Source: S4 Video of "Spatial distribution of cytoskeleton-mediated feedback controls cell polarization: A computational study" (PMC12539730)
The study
The authors use computer models, together with imaging of Dictyostelium and neutrophil-like cells, to ask how positive and negative feedback from the cytoskeleton to the signalling network affects cell polarity.

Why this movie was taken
It is one of several perturbation experiments compared with the models. Human HL-60 cells differentiated into neutrophil-like cells are imaged live by confocal microscopy at a middle plane, without chemoattractant. Left panel, red: CRY2PHR-mCherry-KRas4B G12V ΔCAAX, an active Ras that is cytosolic until blue light is used to recruit it to the cell periphery through the membrane anchor CIBN-CAAX. Right panel, cyan: LifeAct-miRFP703, which reports F-actin, in the same field. The 488 nm laser is switched on over the whole field at about frame 50, and the label "488 nm ON" marks the illuminated period. Frames are 7 s apart; the printed clock (min:s) runs from 00:00 to 20:04. Scale bar 5 µm.

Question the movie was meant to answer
What happens to the distribution of the Ras construct and F-actin, and to cell shape and movement, before and after global light-triggered Ras recruitment?

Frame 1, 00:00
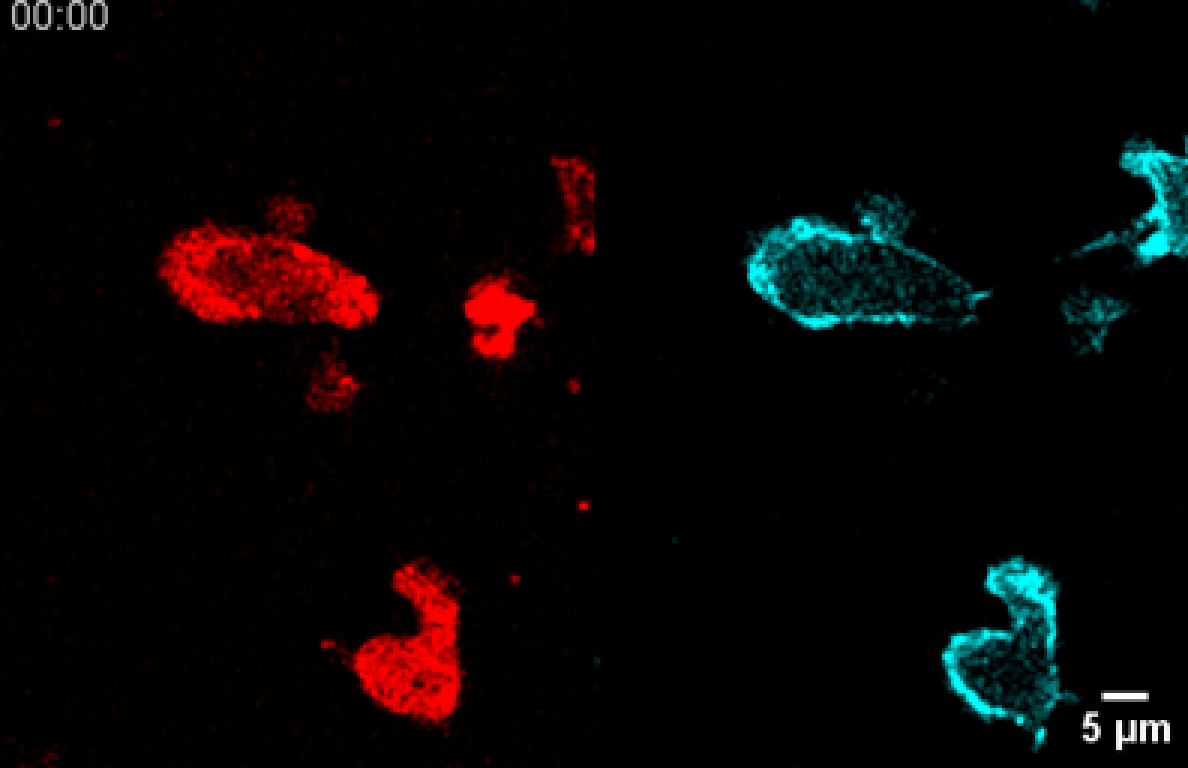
These neutrophil-like cells move by splitting their cortex into two states. In neutrophils generally, Ras and PI3K activity at the front drives Rac and branched actin assembly, while RhoA and myosin II contract the back; actin and myosin in turn feed back on the signalling, which helps keep one front dominant. The experiment will bypass the cell's own control of where Ras is active. Blue light makes CRY2 bind membrane-anchored CIBN, pulling constitutively active KRas to the entire periphery, with no chemoattractant to give direction.

Before illumination, the cells are already polarised, so they have broken symmetry spontaneously. The elongated cell concentrates LifeAct along its broad end and part of its sides, leaving little at the tapered end; the broad end is probably the front, although a single frame cannot show movement. The bent cell below has F-actin in a lobe and along its opposite rounded edge, so it may have competing protrusions. The Ras construct fills the cell bodies without a continuous membrane rim, as expected for an unrecruited cytosolic protein. It is dimmer in part of the elongated cell's interior, probably where the nucleus or granules exclude it, and its brightness at the tapered end lacks matching F-actin, so it does not mark a front.

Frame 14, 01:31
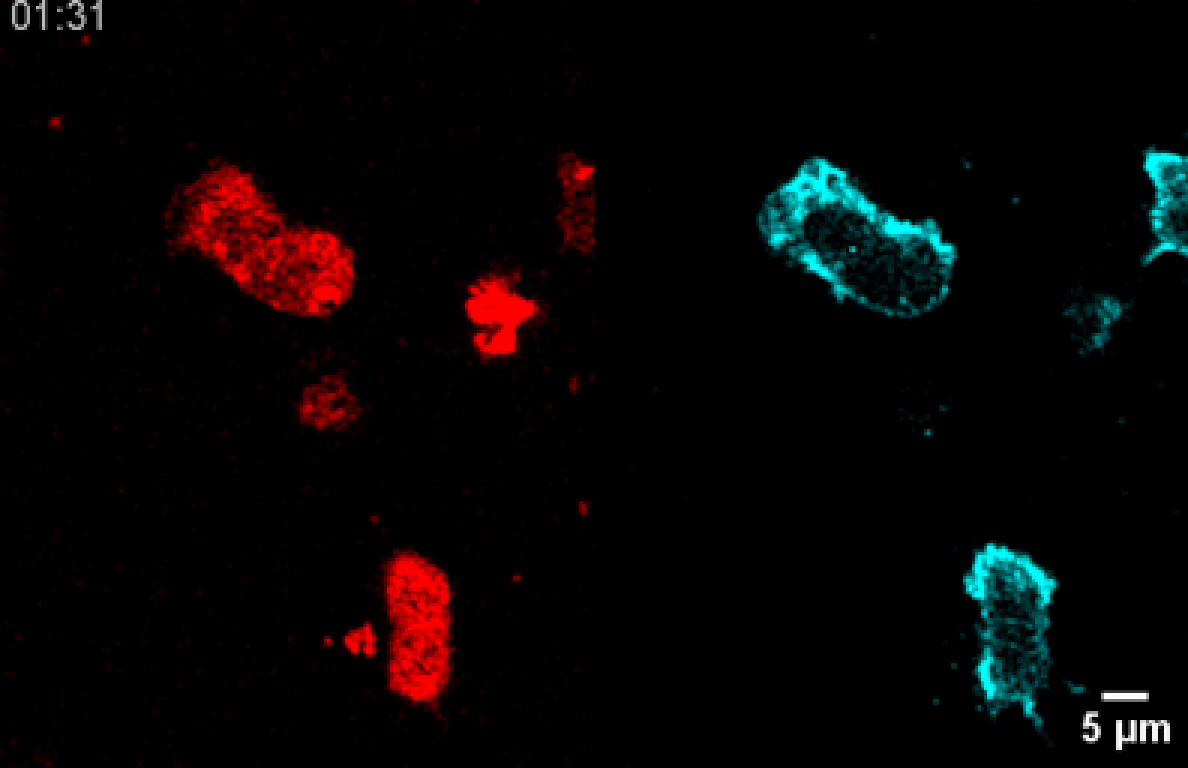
Both cells keep remodelling their fronts without light or chemoattractant, so these are the dynamics of their own signalling and cytoskeleton. The upper cell draws in its tapered end and shortens over roughly the first minute while ruffles form at its broad end and along one flank. It then pushes a new lobe obliquely from the broad end, with dense LifeAct there and only a thin F-actin line around the now rounded opposite end. This supports the broad end as its front and shows that the front can turn. Actomyosin contraction probably retracts the rear, but myosin is not labelled.

The lower cell loses its side bulge within about 28 s and straightens; F-actin then builds up at one end, although a patch persists near the other. One protrusion has apparently won, as expected if fronts compete through shared components or cortical tension. The cell has barely travelled, so its polarity is still incomplete. The Ras construct stays cytosolic, following cell shape without forming a rim.

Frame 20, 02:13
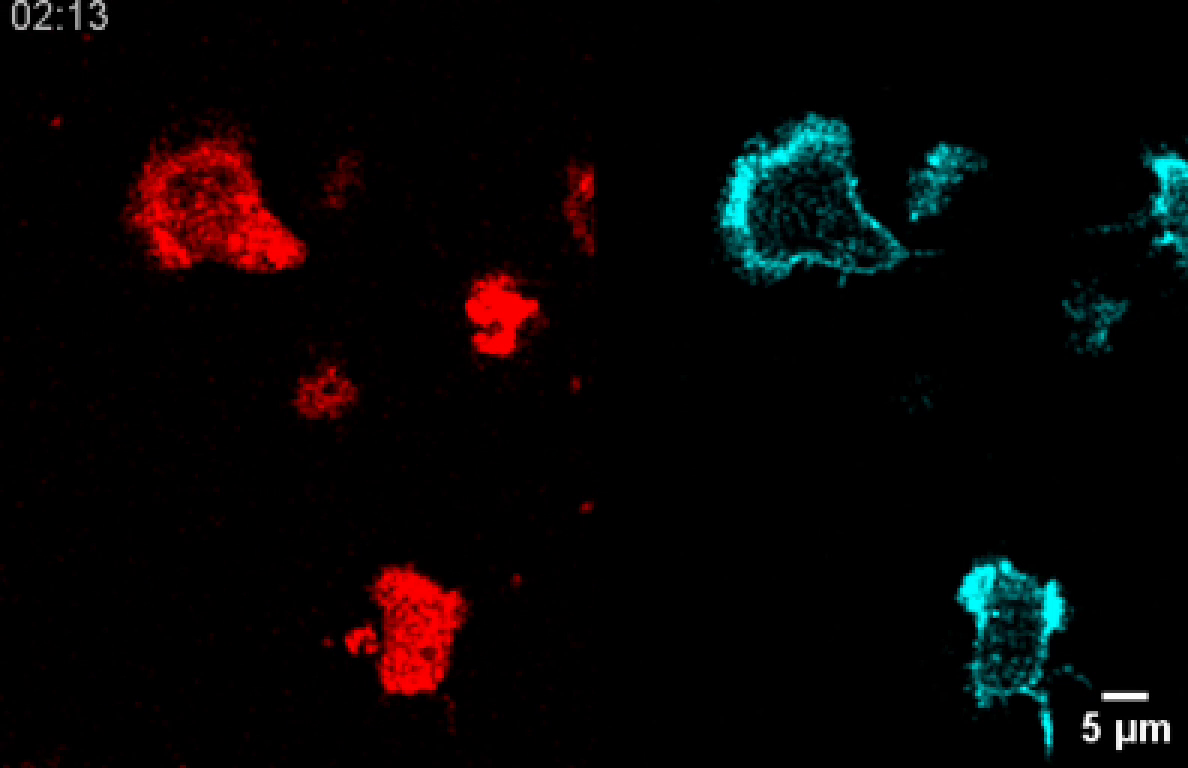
The upper cell now completes its polarity and starts to crawl. Its oblique lobe spreads within about 40 s into a broad fan edged by a crescent of dense LifeAct, while the F-actin on the flank near the opposite end thins to a line and that end narrows into a tail. Front and rear both shift about 5–7 µm in the same direction, so protrusion and retraction are coupled. Actin assembly is probably pushing the front while myosin contraction pulls in the rear. A fine strand behind the tail is probably a retraction fibre.

The lower cell loses its rear F-actin patch early, confirming which end won, but its front then splits into two F-actin-rich lobes at the corners. The cell shortens without clear travel, as expected if the lobes compete.

The Ras construct remains cytosolic. It is brighter in the upper cell's tail than in its fan, so front actin is not following it. The F-actin patch appearing beside that cell is probably part of another cell entering the focal plane.

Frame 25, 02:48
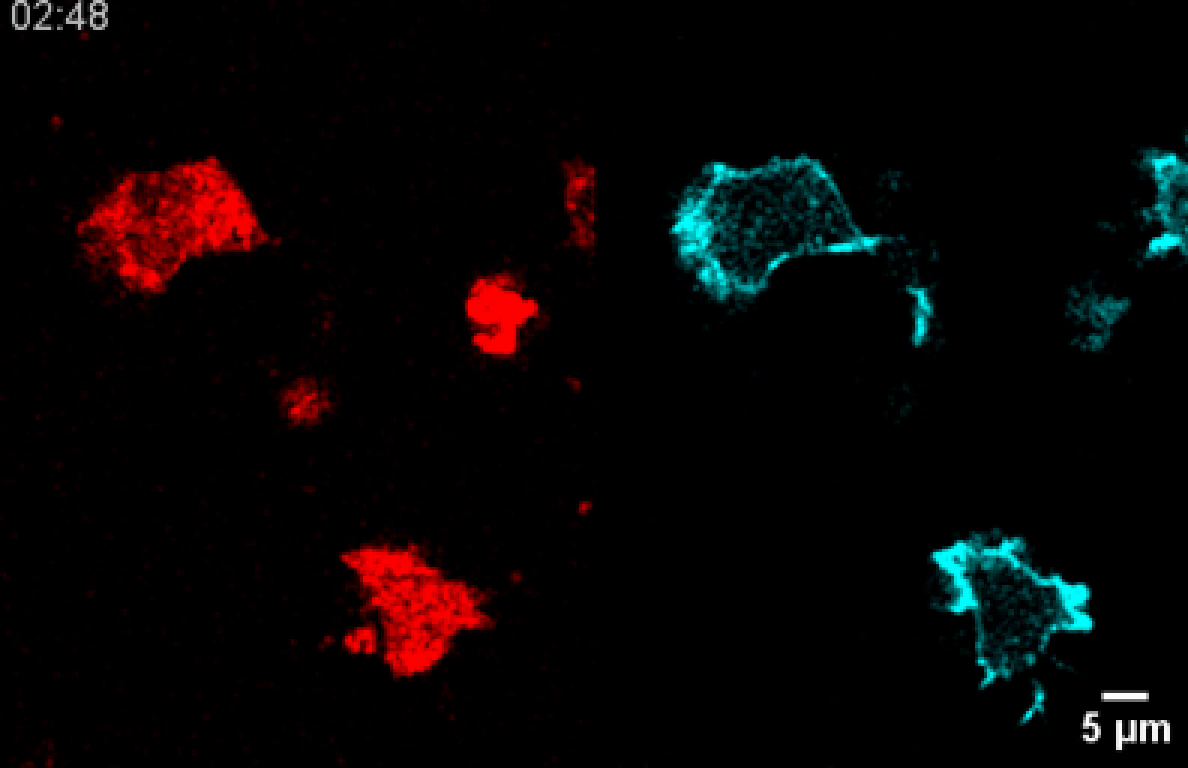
The upper cell now crawls persistently, concentrating its front as it goes. The leading edge advances about 6 µm in 35 s, a typical neutrophil speed, but the rear of the body follows by only 2–3 µm, so the cell lengthens: protrusion is outrunning retraction. The fan's outer flank loses its dense LifeAct within about 14 s and draws in, leaving F-actin concentrated on the leading face, so part of the front has switched off while the rest protrudes. F-actin brightens along the narrow tail, probably as actomyosin bundles pull it in.

The lower cell's competition is still unresolved. Its two lobes pull apart, widening the cell from about 15 to 20 µm, each keeping dense F-actin, while the rear narrows to a point and the cell becomes triangular. Two fronts of similar strength probably stretch the cell between them, and neither has yet suppressed the other. The fibre trailing from its rear shortens.

The Ras construct stays cytosolic in both cells. Beside the upper cell, one F-actin patch fades as another appears, probably protrusions of a cell mostly outside this plane.

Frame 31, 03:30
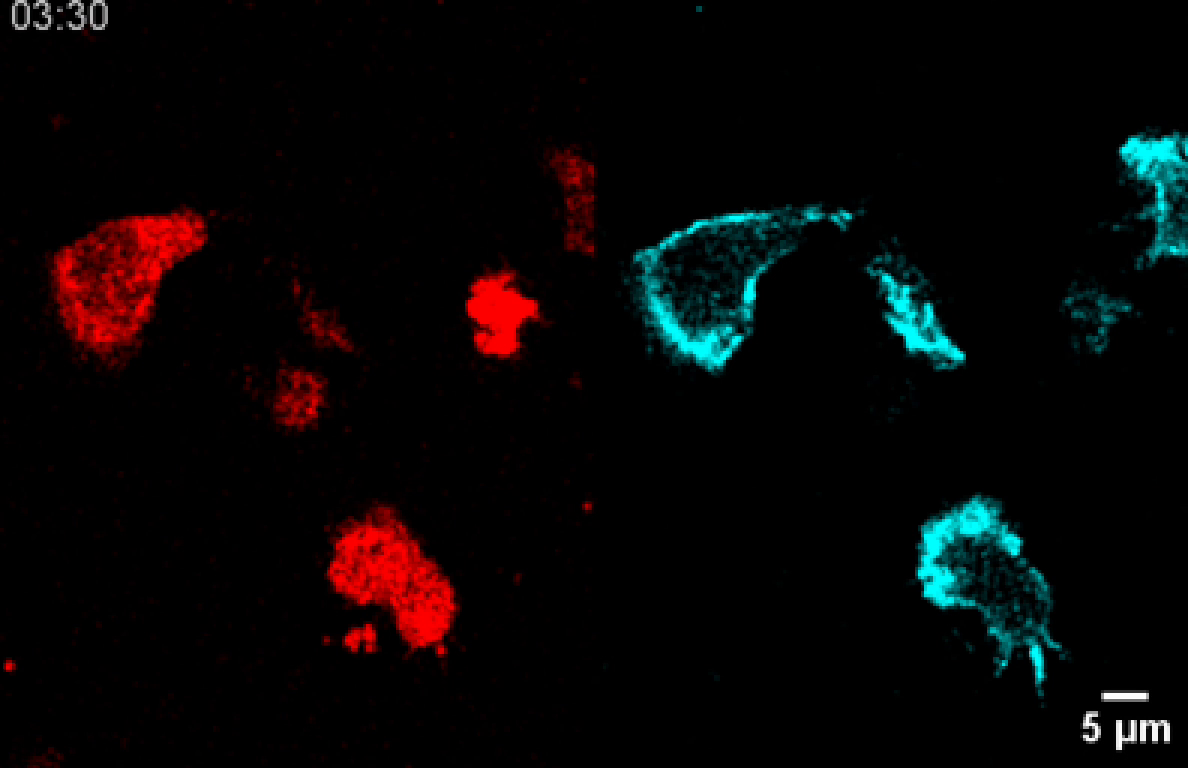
The lower cell's competition now resolves: one front survives and the other collapses. Its side lobe loses dense LifeAct and flattens within about 20 s, while the opposite lobe swells with F-actin. That actin then spreads into a single broad crescent and the front advances about 4 µm. The rear of the body hardly moves, so the cell lengthens along its new axis, and F-actin-rich fibres trail behind it, probably where it still adheres. Limited shared components or cortical tension could both favour the stronger lobe; LifeAct alone cannot tell them apart.

The upper cell keeps one front but steers it. Dense F-actin shifts within about 20 s from the former leading face to an adjacent corner, which extends about 8 µm. The tail tip follows by only about 3 µm, so the cell stretches; F-actin gathers at the tail's tip, then breaks into a thin string, probably as it thins while still adhering.

The neighbouring F-actin patch lengthens to about 15 µm and gains faint Ras signal, supporting a cell extending into this plane. The Ras construct remains cytosolic, so this turning and winner selection occur without its recruitment.

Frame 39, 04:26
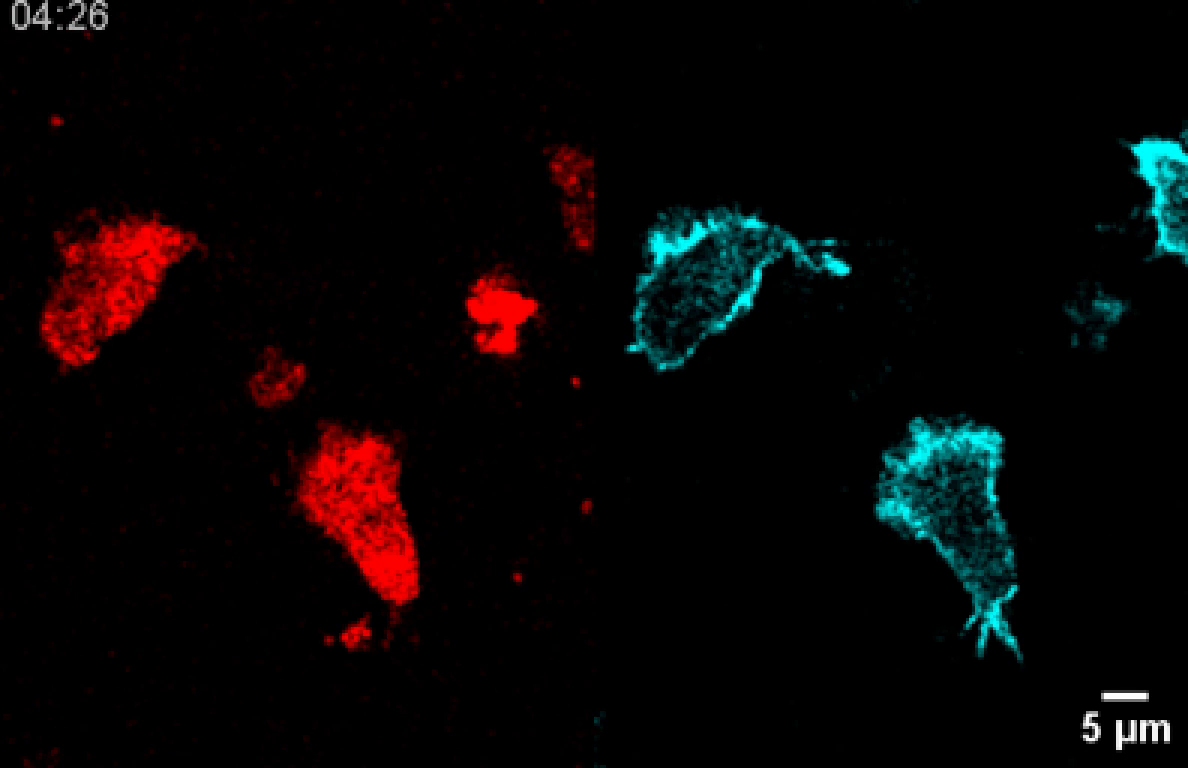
The two cells now diverge: the lower cell turns its winning front into sustained crawling, while the upper cell loses its front and starts another. In the lower cell, F-actin first builds at one corner, then spreads by 04:19 into a broad crescent. The leading edge advances about 11 µm in 56 s and the rear about 4–5 µm, so the cell stretches into a wedge. F-actin fibres converge at its narrow tail, probably where adhesions resist contraction.

The upper cell pushes its corner a few micrometres further until about 03:51, then loses the dense LifeAct there within about 14 s and draws the tip back. From about 04:19 a new F-actin ruffle grows on the outer flank. Local inhibition or actin turnover could have ended the old front, releasing components or tension that restrained other sites; neither is measured here.

The neighbouring patch loses F-actin and Ras signal together, so that protrusion probably retracted or left the plane. The Ras construct remains cytosolic, so this front switching is spontaneous.

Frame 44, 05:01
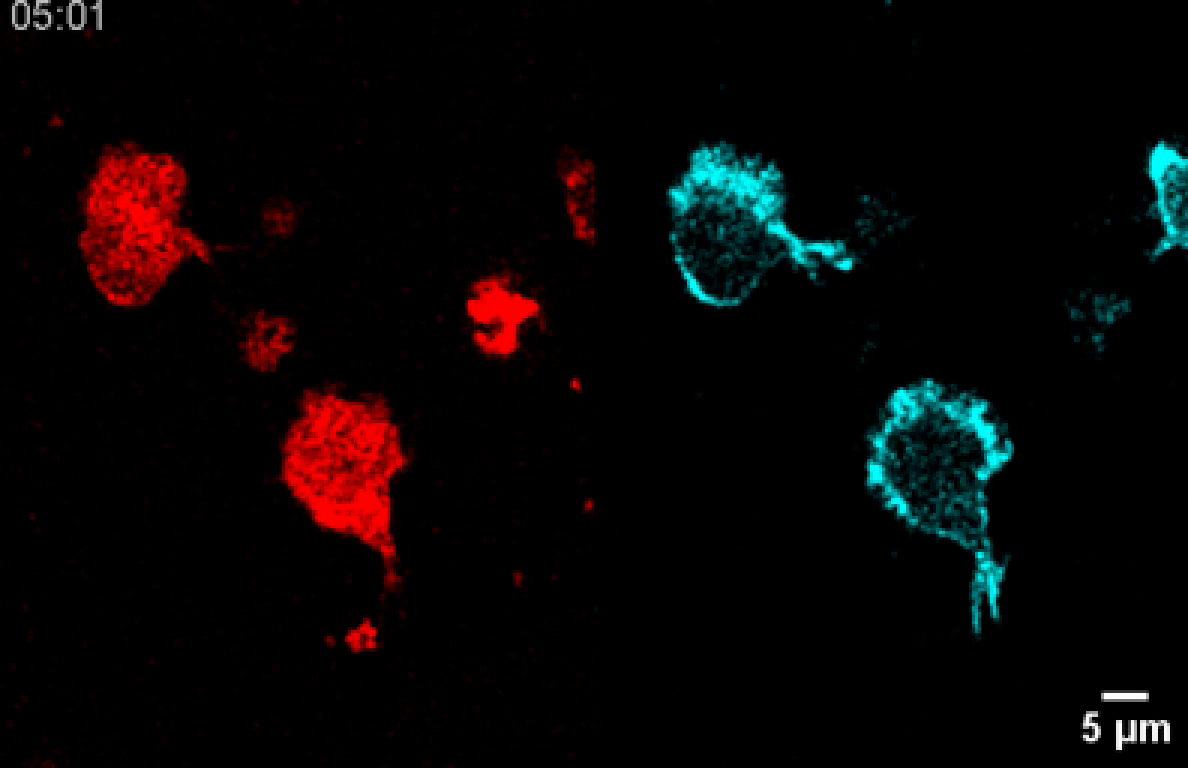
The upper cell now rebuilds its polarity along a new axis, turning its former front into a rear. The new ruffle on its outer flank spreads within about 20 s into a broad F-actin-rich cap and advances about 7 µm. The abandoned front rounds up and is drawn in by a similar distance, edged by a thin, smooth F-actin line that brightens at the end. That line is probably contractile actomyosin cortex, though myosin is not labelled. The old tail stays anchored as an F-actin-rich strand at the cell's side, so adhesion there outlasts the polarity that made it.

The lower cell keeps its front and finally releases its stretch. Its front advances about 4 µm while the wide rear of the body moves up about 6 µm, narrowing to a thread, and the wedge becomes a rounded body. Contraction has probably caught up with protrusion. Its F-actin crescent also spreads around both flanks, so the front is broad.

The Ras construct remains cytosolic, even extending into both tails, so these are still unperturbed dynamics.

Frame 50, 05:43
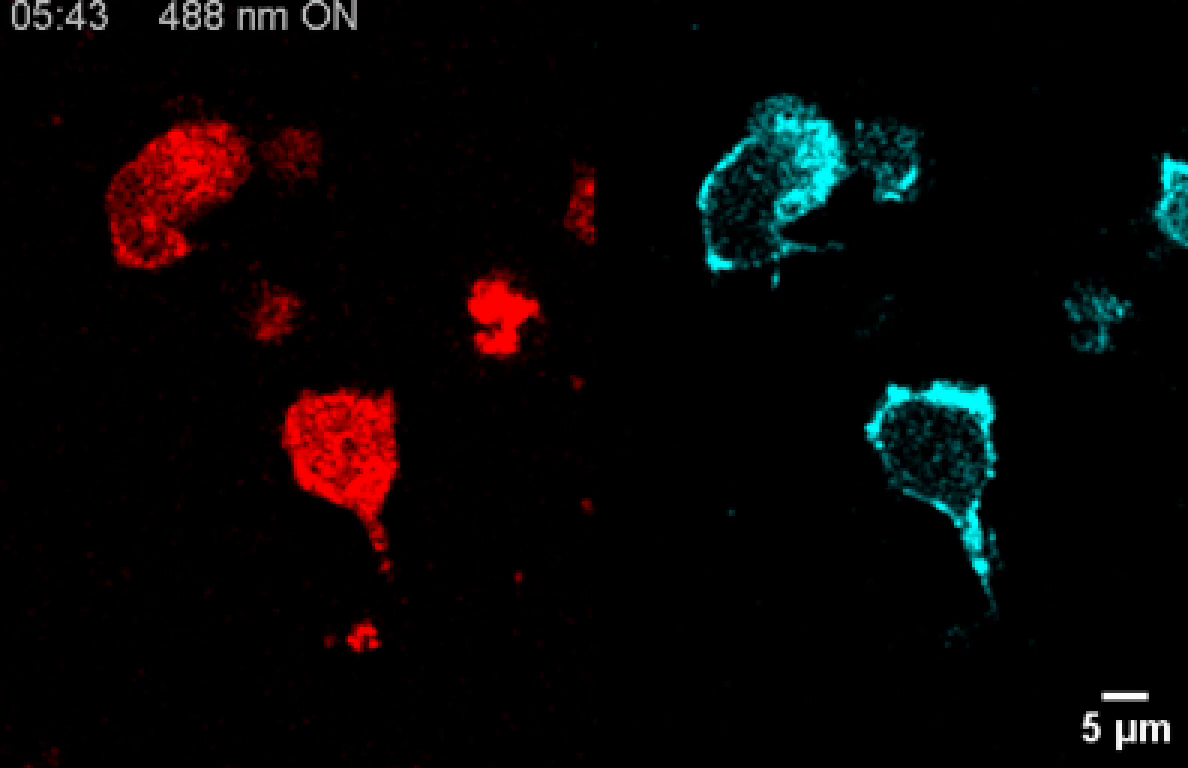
Blue light arrives only in the last frame, when both cells have a clear front and rear. The upper cell steers its new front. Dense F-actin moves from the cap onto the adjoining flank by about 05:22, and the front advances roughly 8 µm toward that side, bending the cell into a crescent. The old tail strand thins and collapses to fine fibres over the same 20 s, so its adhesion has probably released. At the rear, the F-actin line contracts to a bright corner, probably through actomyosin.

The lower cell sharpens its polarity without advancing. F-actin clears from its rear flanks and concentrates along the leading face, while the paired tail fibres merge into one. The rear of its body moves up about 2–3 µm, so contraction now outpaces protrusion.

The neighbouring cell's F-actin patch returns with a bright edge. The Ras construct shows no convincing rim yet. CRY2 typically binds CIBN within seconds, so this frame probably catches the very start of recruitment, and these actin patterns are essentially the baseline.

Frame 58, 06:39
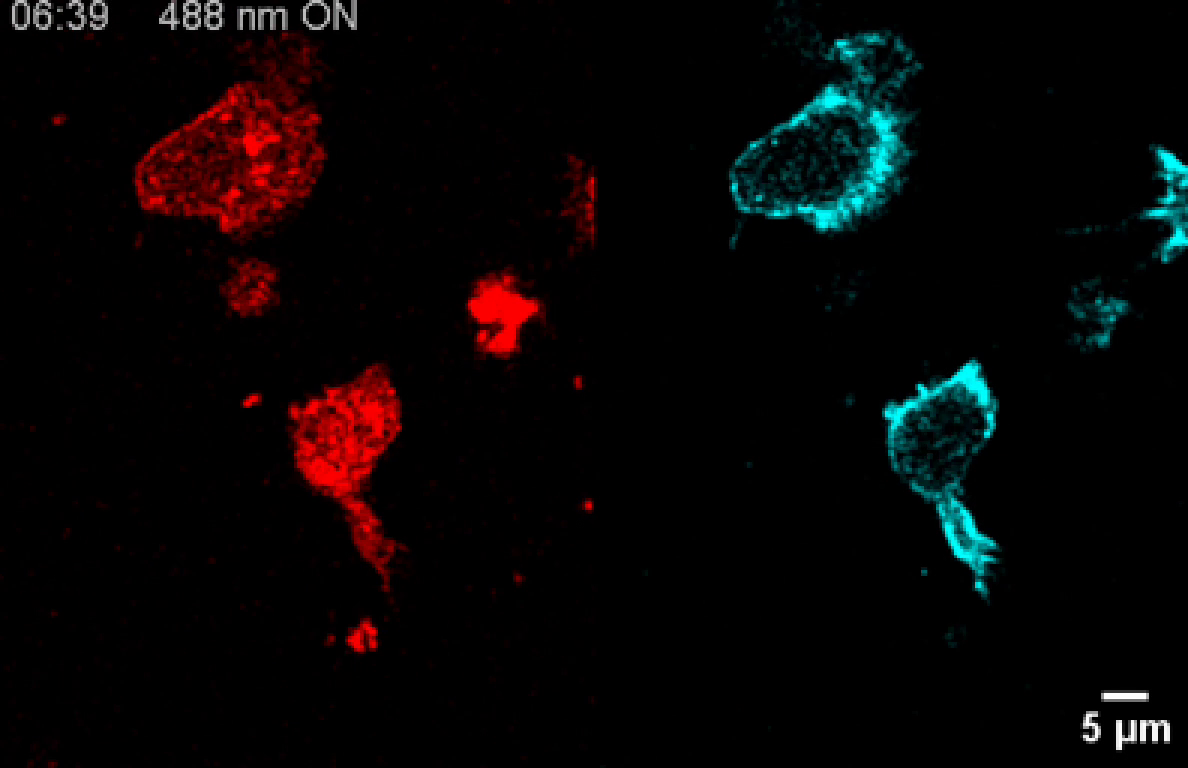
Recruitment is fast in the upper cell and not detectable in the lower one. In the upper cell, the Ras construct drains from the interior as soon as the light is on: interior brightness falls by about a quarter in the first 7 s and by half by 06:18, while the cell's total signal stays constant, so the construct is redistributing rather than bleaching. The edge outshines the interior from about 05:57–06:04, fitting CRY2 binding CIBN-CAAX. Bright clumps inside from about 06:11 could be CRY2 clusters or CIBN on internal membranes.

The upper cell's existing front meanwhile dissolves. Its dense F-actin thins by 06:11 to a narrow line, and LifeAct edges nearly the whole outline with small ruffles on the opposite flank. From about 06:25 a single broad, fringed front rebuilds and advances about 6 µm, while the Ras-rimmed rear keeps only a thin actin line. This brief evening-out could be a first response to Ras, or another of the cell's spontaneous front switches. Active Ras at the rear has not triggered dense actin there, probably because actomyosin still holds the back.

The lower cell's Ras edge never outshines its interior, which dims by only about 5%, so it probably has little usable CIBN. Its F-actin narrows to one front corner by about 06:04, then spreads back across the face, while its tail stays F-actin-rich. Such shifts under light but without a rim look like baseline behaviour.

